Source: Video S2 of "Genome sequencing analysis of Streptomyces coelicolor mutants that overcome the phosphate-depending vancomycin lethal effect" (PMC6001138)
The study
The author selects Streptomyces coelicolor mutants on vancomycin and kanamycin in phosphate-containing medium, sequences their genomes, and compares their antibiotic resistance and growth with those of the parental strains.

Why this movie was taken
It is one of six movies comparing the growth of parental and selected strains. This one shows W2, a parental strain: S. coelicolor M145 carrying the integrated plasmid pHJH4, in which the vanJ promoter drives a kanamycin-resistance gene (neo). Spores were loaded into a CellASIC ONIX B04A microfluidic plate under a constant flow of TSB (tryptic soy broth), without vancomycin. There is no fluorescent marker; the single grey panel is transmitted light (phase contrast in the text, bright field in the caption), 100x oil objective. One image every 10 min for 20 h, 121 frames, played at 4 frames per second. No clock or scale bar is visible in the frames seen; pixel size is not given.

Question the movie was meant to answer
How do spores of this parental strain develop over 20 h in rich medium without antibiotic, and how fast and in what form do they grow?

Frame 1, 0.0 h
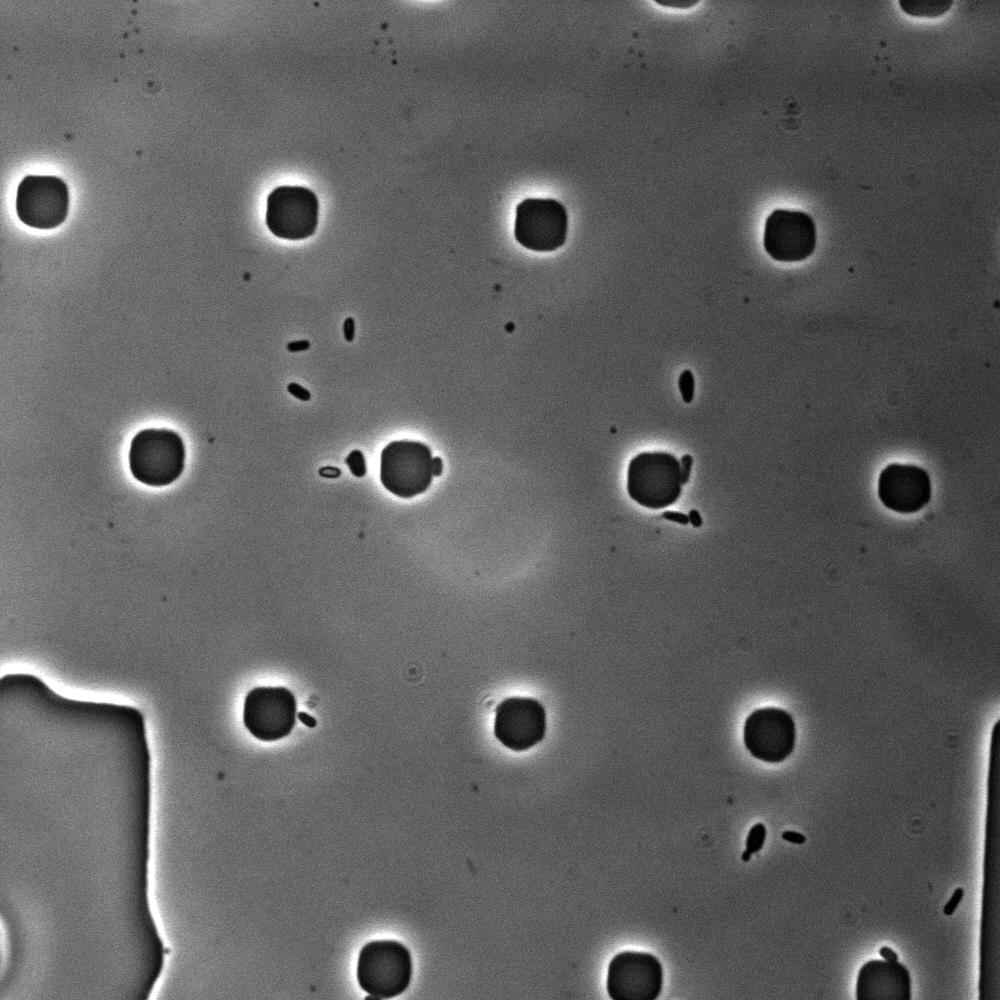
The cells here are spores of *Streptomyces coelicolor*, a filamentous bacterium that grows as branching hyphae rather than dividing into separate rods. In this genus, a wetted spore normally rehydrates, loses its refractility, swells and restarts metabolism. It then pushes out one or two germ tubes, which lengthen only at their tips, where DivIVA-organised complexes insert new peptidoglycan. Later branches set up new tips, so mycelial mass can rise roughly exponentially while each tip advances at a fairly steady rate. Strain W2 carries a vanJ-promoter–neo reporter, but with no vancomycin in the TSB, that resistance circuit should be largely idle. The movie therefore tests baseline germination and growth, against which selected mutants can be compared.

At the start the system is a sparse population with no mycelium: about fifteen short, separate oval bodies lie singly or in small groups, some lodged against the chamber's support pillars. Most are phase-dark, consistent with spores already hydrated and perhaps in early germination. A few are plumper, and one has a small knob at its end, which could be an emerging germ tube or just a neighbouring spore. One pale-centred body with a dark outline beside a pillar may be an empty or dead spore; whether it grows will tell.

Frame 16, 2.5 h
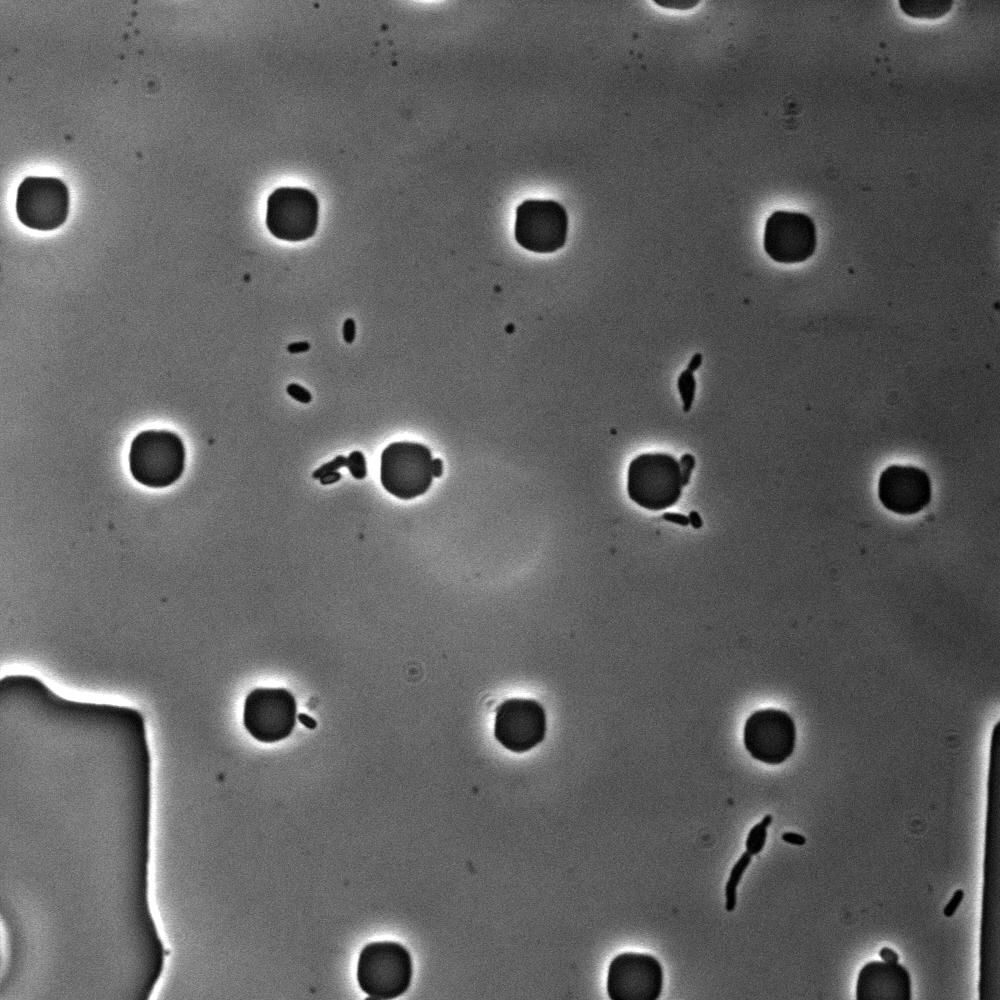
Germination is under way but unsynchronised: three of the plumper spores have switched to polar growth, while slimmer ones are either swelling or idle. The knob noted earlier was indeed a germ tube. It lengthens throughout the interval to about two spore lengths, while the spore body hardly enlarges, which fits new wall being added at the tip, probably by a DivIVA-organised complex. Late in the interval this spore sends out a second tube from its opposite pole. The spore left of the central pillar has a clear tube by about 0.5 h, which grows alongside and nudges the pale-centred body, itself inert and probably dead or empty. The isolated plump spore follows, with one tube from about 1.2 h and its other end now tapering outward.

Two of the upper-left trio swell without a tube, their outlines enlarging by roughly 12 and 20 per cent, whereas their slim neighbour and several other slim spores change by only a few per cent. Swelling before tube emergence is the known order in *Streptomyces* (PMC5693915). Because all share the same flowing medium, the lag probably reflects differences between spores, such as stored reserves, hydration or viability. No branches have formed.

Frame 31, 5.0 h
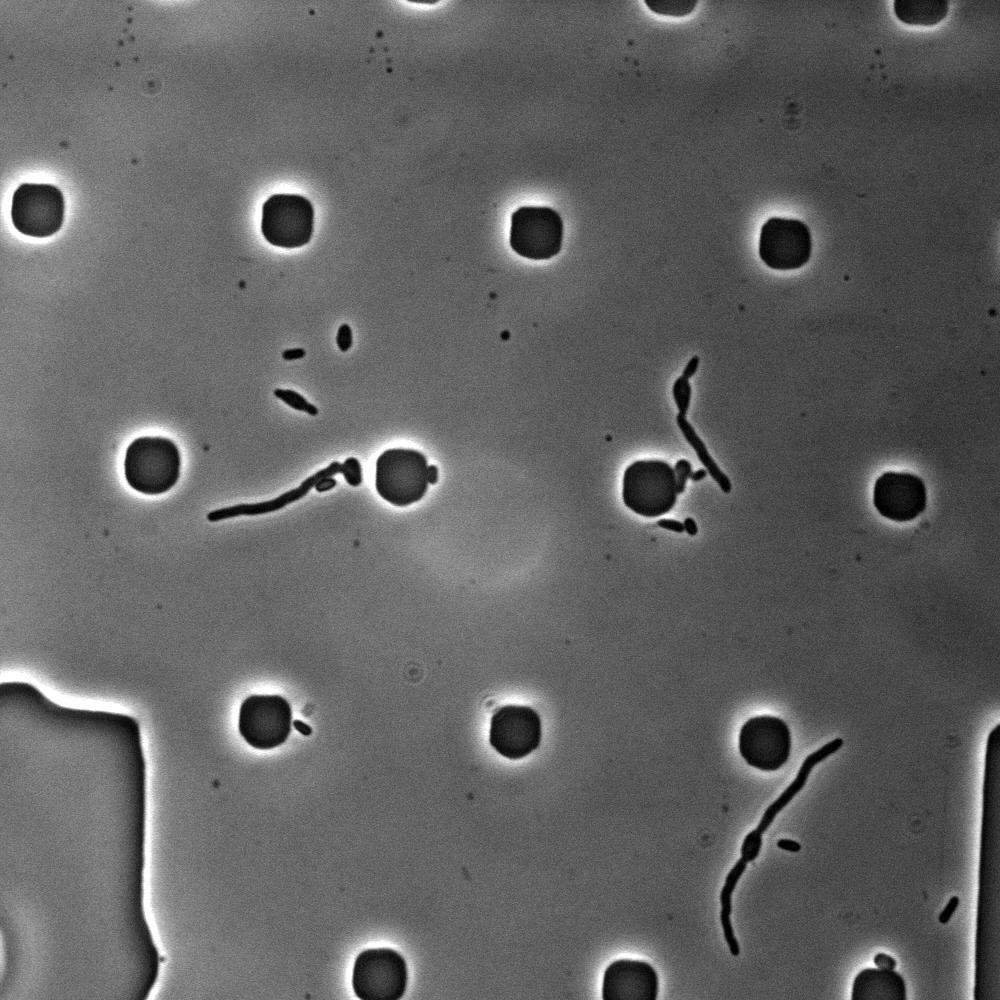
The germlings that woke first are now in outgrowth, and their growth shifts between tips. In the most advanced germling, the second tube extends to several spore lengths and overtakes the first, which advances only modestly. The isolated plump spore does the same: its older tube barely lengthens while the opposite pole builds a long one. A newer tip is probably capturing most of the wall precursors, although unequal polarisome size could also explain this.

The germling beside the pale-centred body has only one long tube, and its tip speeds up about threefold between 2.5 and 5 h. That suggests rising biosynthetic capacity feeding a single outlet, and qualifies my earlier remark about steady tip speed, which applies better to established hyphae.

A second wave is starting, and swelling foreshadows it. One swollen spore of the upper-left trio tapers from both poles by about 3.5 h and has a short tube at one of them by 5 h. Its neighbour has swollen to nearly one and a half times its initial outline area, still without a tube, and a spore against the right-central pillar extends a short tube from about 3.5 h. Several slim spores and the pale-centred body remain unchanged. No branches are visible.

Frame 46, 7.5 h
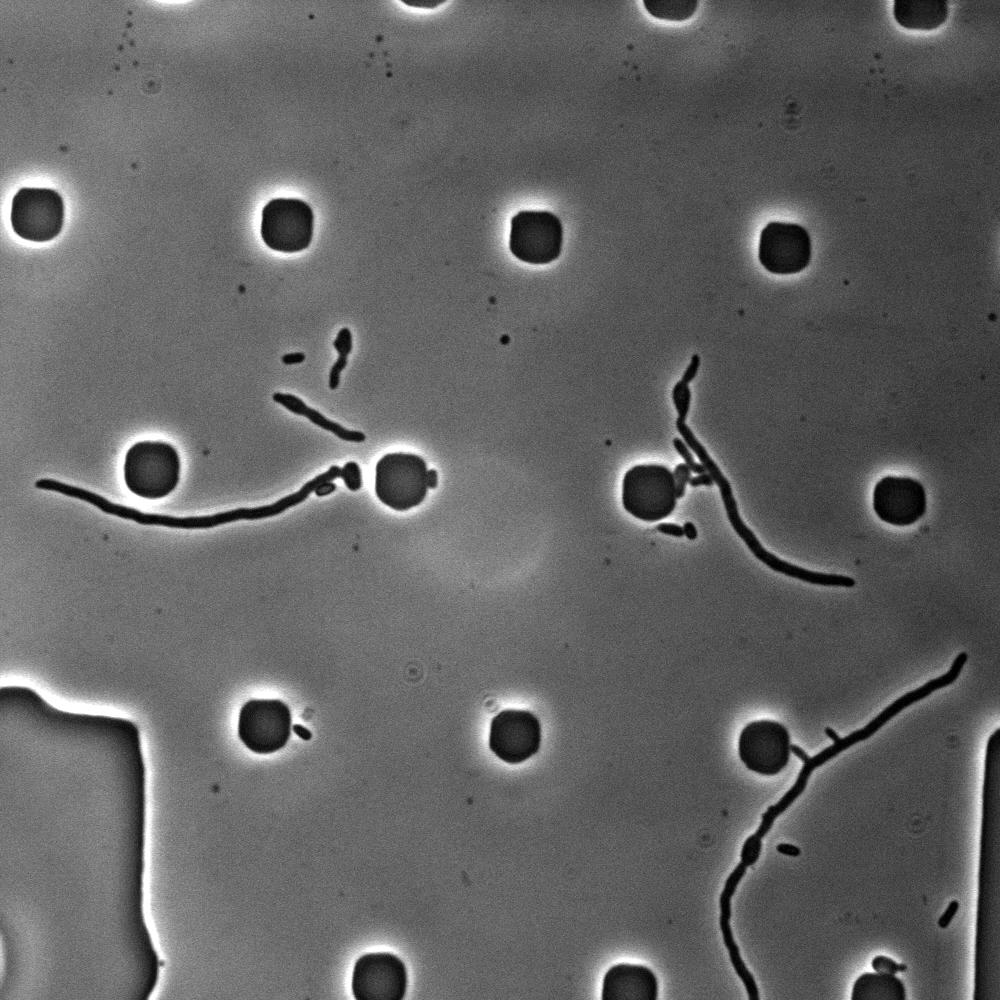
The oldest germling is becoming a mycelium: on one of its tubes, two side branches emerge, visible as buds by about 7.0 h, each making a new growth site. They arise in wall laid down by about 5 h, far behind the advancing tip, one of them on the outer side of a bend. In other *S. coelicolor* work, DivIVA left behind by the tip marks such sites, and branches have been reported to favour the outer side of curves (PMC3297577); that probably happens here.

The leading tips mostly advance steadily, though the long unbranched left hypha drops to about a third of its speed from about 7.0 h, for reasons unclear. The upper-right germling's short tube stays stalled, but the branching germling extends both tubes, so a second tip need not suppress the first.

The first meeting of two germlings occurs at about 5.5 h, when the tube from the right-central pillar reaches the upper-right germling's hypha. A tip, probably the same one, then doubles back and from about 6.8 h runs alongside that hypha toward its spore; fusion cannot be judged. Late germination continues: the tapered trio spore extends mainly from one pole, its plump neighbour has a tube by 6.0 h, and a spore on the bottom-right pillar starts one. Several slim spores and the pale-centred body remain inert.

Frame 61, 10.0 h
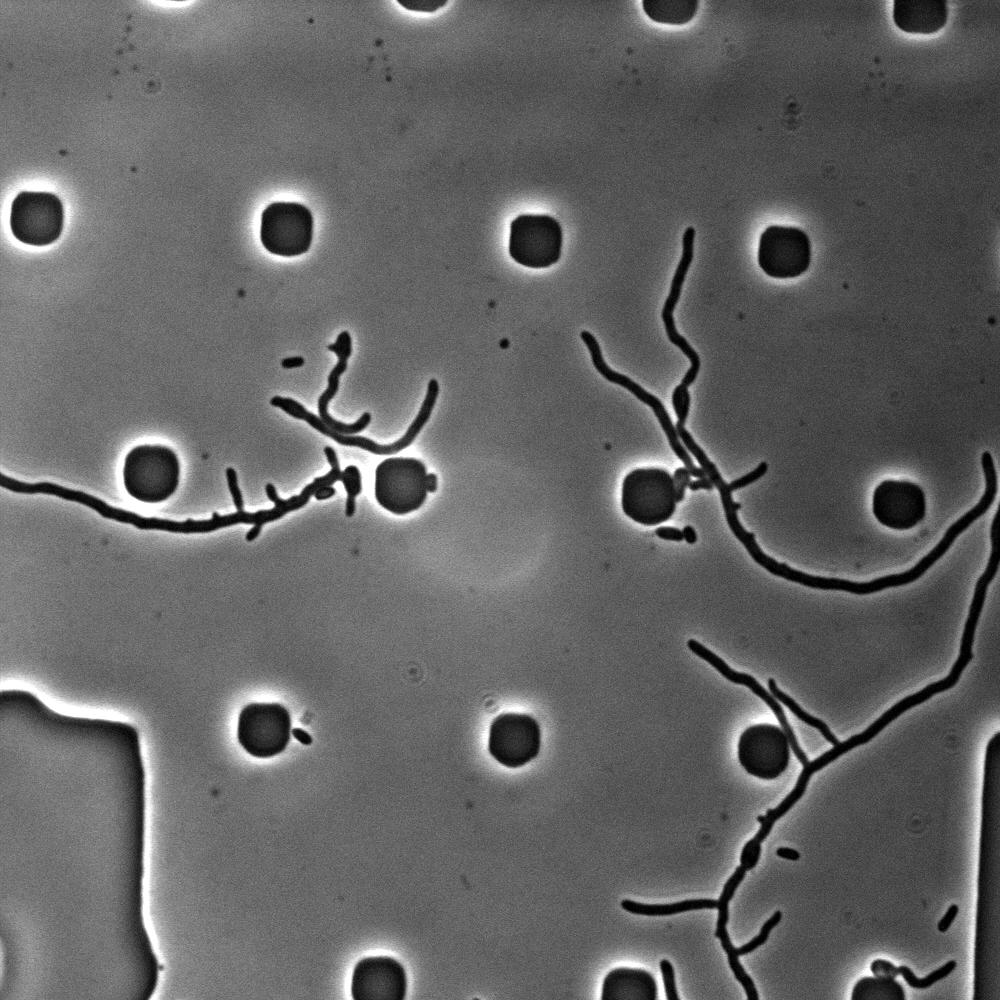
Branching now spreads through the mycelium and multiplies its growth sites, so added length no longer depends on one or two tips per germling. The oldest germling's first side branches become long hyphae, and its other tube adds two more. The left hypha's tip recovers to about two-thirds of its earlier speed before leaving view near 8.2 h, and buds appear on this hypha from about 8.0 h. They follow the slowdown, but a causal link cannot be tested. New branches again sit well behind the tips, probably where DivIVA foci have matured. Its spore also sends out a second tube by about 9.2 h.

The upper-right germling's stalled tube resumes and extends many spore lengths while its opposite tip keeps advancing. This weakens my precursor-competition idea: the stall was reversible, perhaps relieved as biosynthetic capacity rose.

Tips steer by contact. One trio hypha bends around a pillar; its neighbour's tube meets that hypha at about 8.7 h and turns along it, without visible fusion. The doubled-back tip beside the right-central pillar leaves its guiding hypha and becomes a long hypha in open medium. The late germling on the bottom-right pillar lengthens, while several slim spores stay inert.

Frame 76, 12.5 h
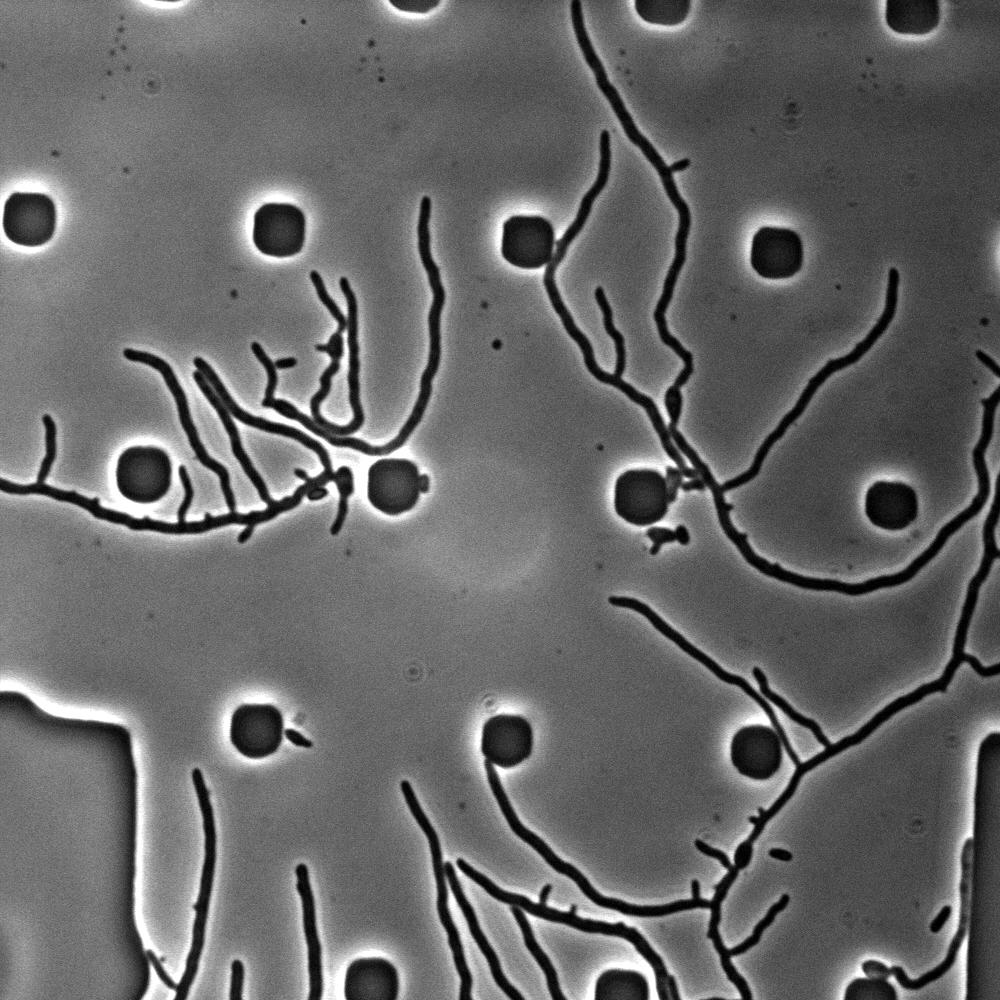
The mycelium is now multiplying its tips, but wall growth is shared very unevenly among them. On the left hypha, upward branches lengthen quickly and new ones appear, while the downward branch barely changes; buds on the upper-right germling's curved hypha also stay stubs. Forming a branch therefore does not guarantee its outgrowth. An established tip can stop too: the oldest germling's long mid-chamber branch halts abruptly at about 11.2 h in open medium. Weaker or lost polarisomes, or local differences in precursor supply, could explain both.

Most active tips head the same way, including hyphae entering from below, whose origins are out of view. Flow or a nutrient gradient could bias them, but few lineages and pillar contacts make this a guess. One tip meets a pillar at about 11 h, rounds it and continues; the bottom-right hypha follows the chamber wall. Two left branches converge without visible fusion.

Both germinated trio spores now grow from their opposite poles. Two more spores germinate very late: a slim one near the right-central pillar fattens and has a tube by about 11.8 h, and the one at the lower-left pillar extends a short tube by about 12 h. At least some slim spores were therefore delayed, not dead; others remain inert.

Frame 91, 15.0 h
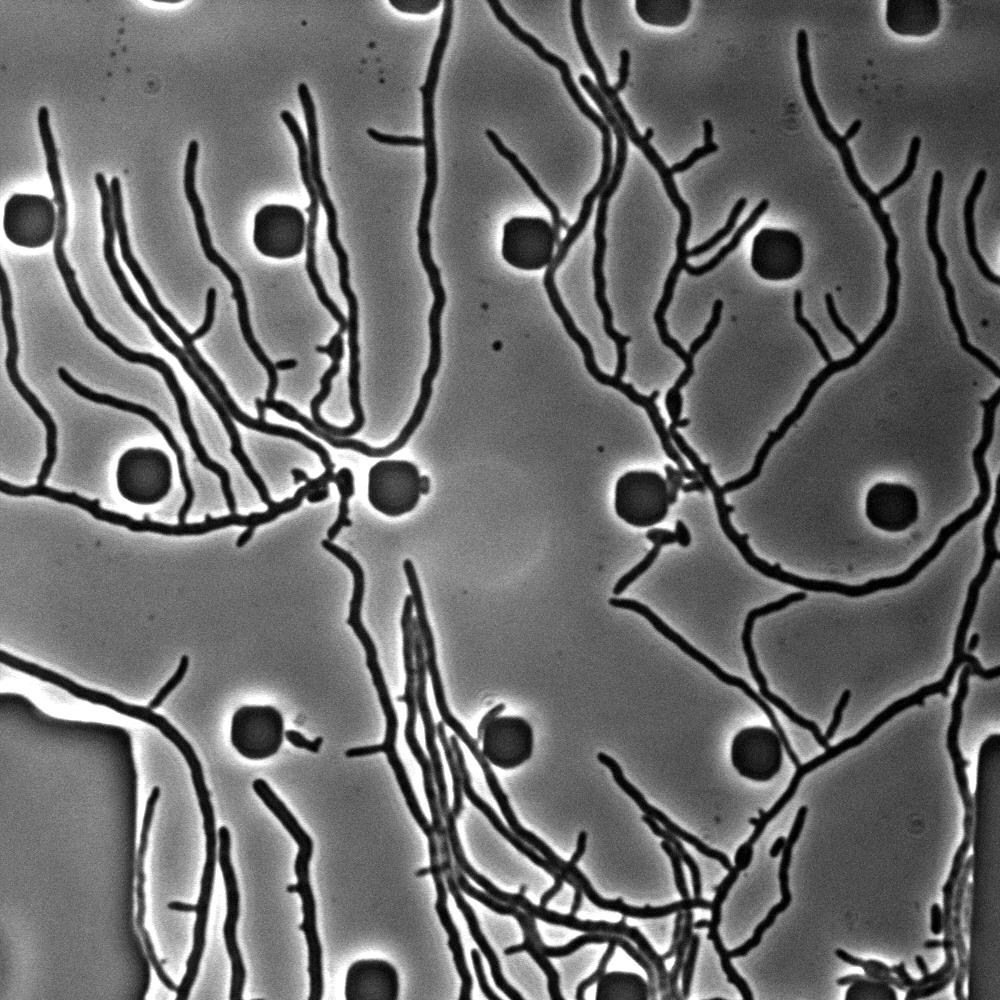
The colony is shifting from a few long hyphae to a network, because new branches form faster than old tips stop. Fresh side branches appear on nearly every long hypha, again well behind the tips. One buds at about 14.2 h on the outer side of the bend where a hypha rounds the chamber corner, consistent with the curvature idea.

A young left-hypha branch beside a pillar, still short at 12.5 h, elongates and curves around it, so shortness alone does not mean arrest. Conversely, the mid-chamber tip that halted in the previous interval makes no progress all interval, before anything touches it, while its neighbouring branch grows on. Control therefore probably acts at each tip, perhaps through polarisome loss, rather than colony-wide shortage.

Hyphae from below align into a bundle, and its leader reaches the left spore's short tube by 15.0 h; fusion cannot be judged. The right-central late germling's tube lengthens substantially, whereas the one at the lower-left pillar grows slowly and kinks sharply near its tip. An advancing branch of the oldest germling pushes an inert slim spore aside from about 13.8 h, so growing tips exert force on what they meet. The shared heading persists, its cause unresolved.

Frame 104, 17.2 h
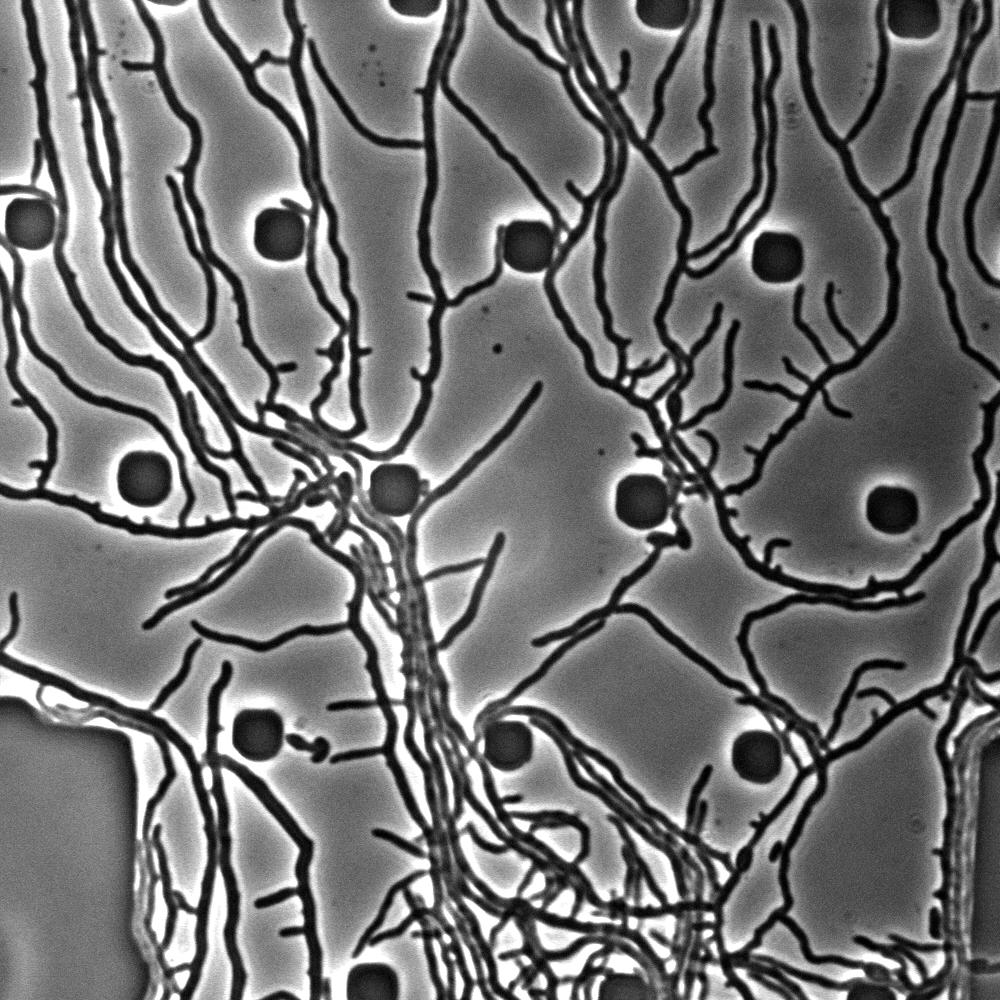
The mycelium moves from spreading to filling in: leading hyphae leave view along the chamber while side branches invade the spaces between them, producing a dense tangle near the lower germlings. The bundle from below thickens as hyphae follow one another. Its leader, past the left spore's tube, reaches the left hypha at about 15.5 h, turns along it and then heads away beside that hypha's downward branch. That long-stalled branch had already resumed by about 15.3 h, just before the two came together. A second bundle hypha reaches the central pillar at about 15.7 h, skirts it and continues into open medium, so contact redirects a tip without stopping it.

The bundle's left flank already carried side branches, which lengthen; its right flank buds from about 16.0 h, and those branches become long within about an hour, pointing outward. Outgrowth from crowded hyphae argues against simple local nutrient shortage in flowing medium.

The shared heading now looks weaker. The right-central germling's tube passes the halted mid-chamber tip, meets an oncoming hypha at about 16.7 h, and the two slide past each other. Branch position and obstacles probably shape direction as much as flow. Many stubs on the right curved hypha remain short. The lower-left pillar germling keeps lengthening slowly, but its tube curls into a tight hook, so its reach hardly changes. Where hyphae meet or cross, fusion cannot be judged.

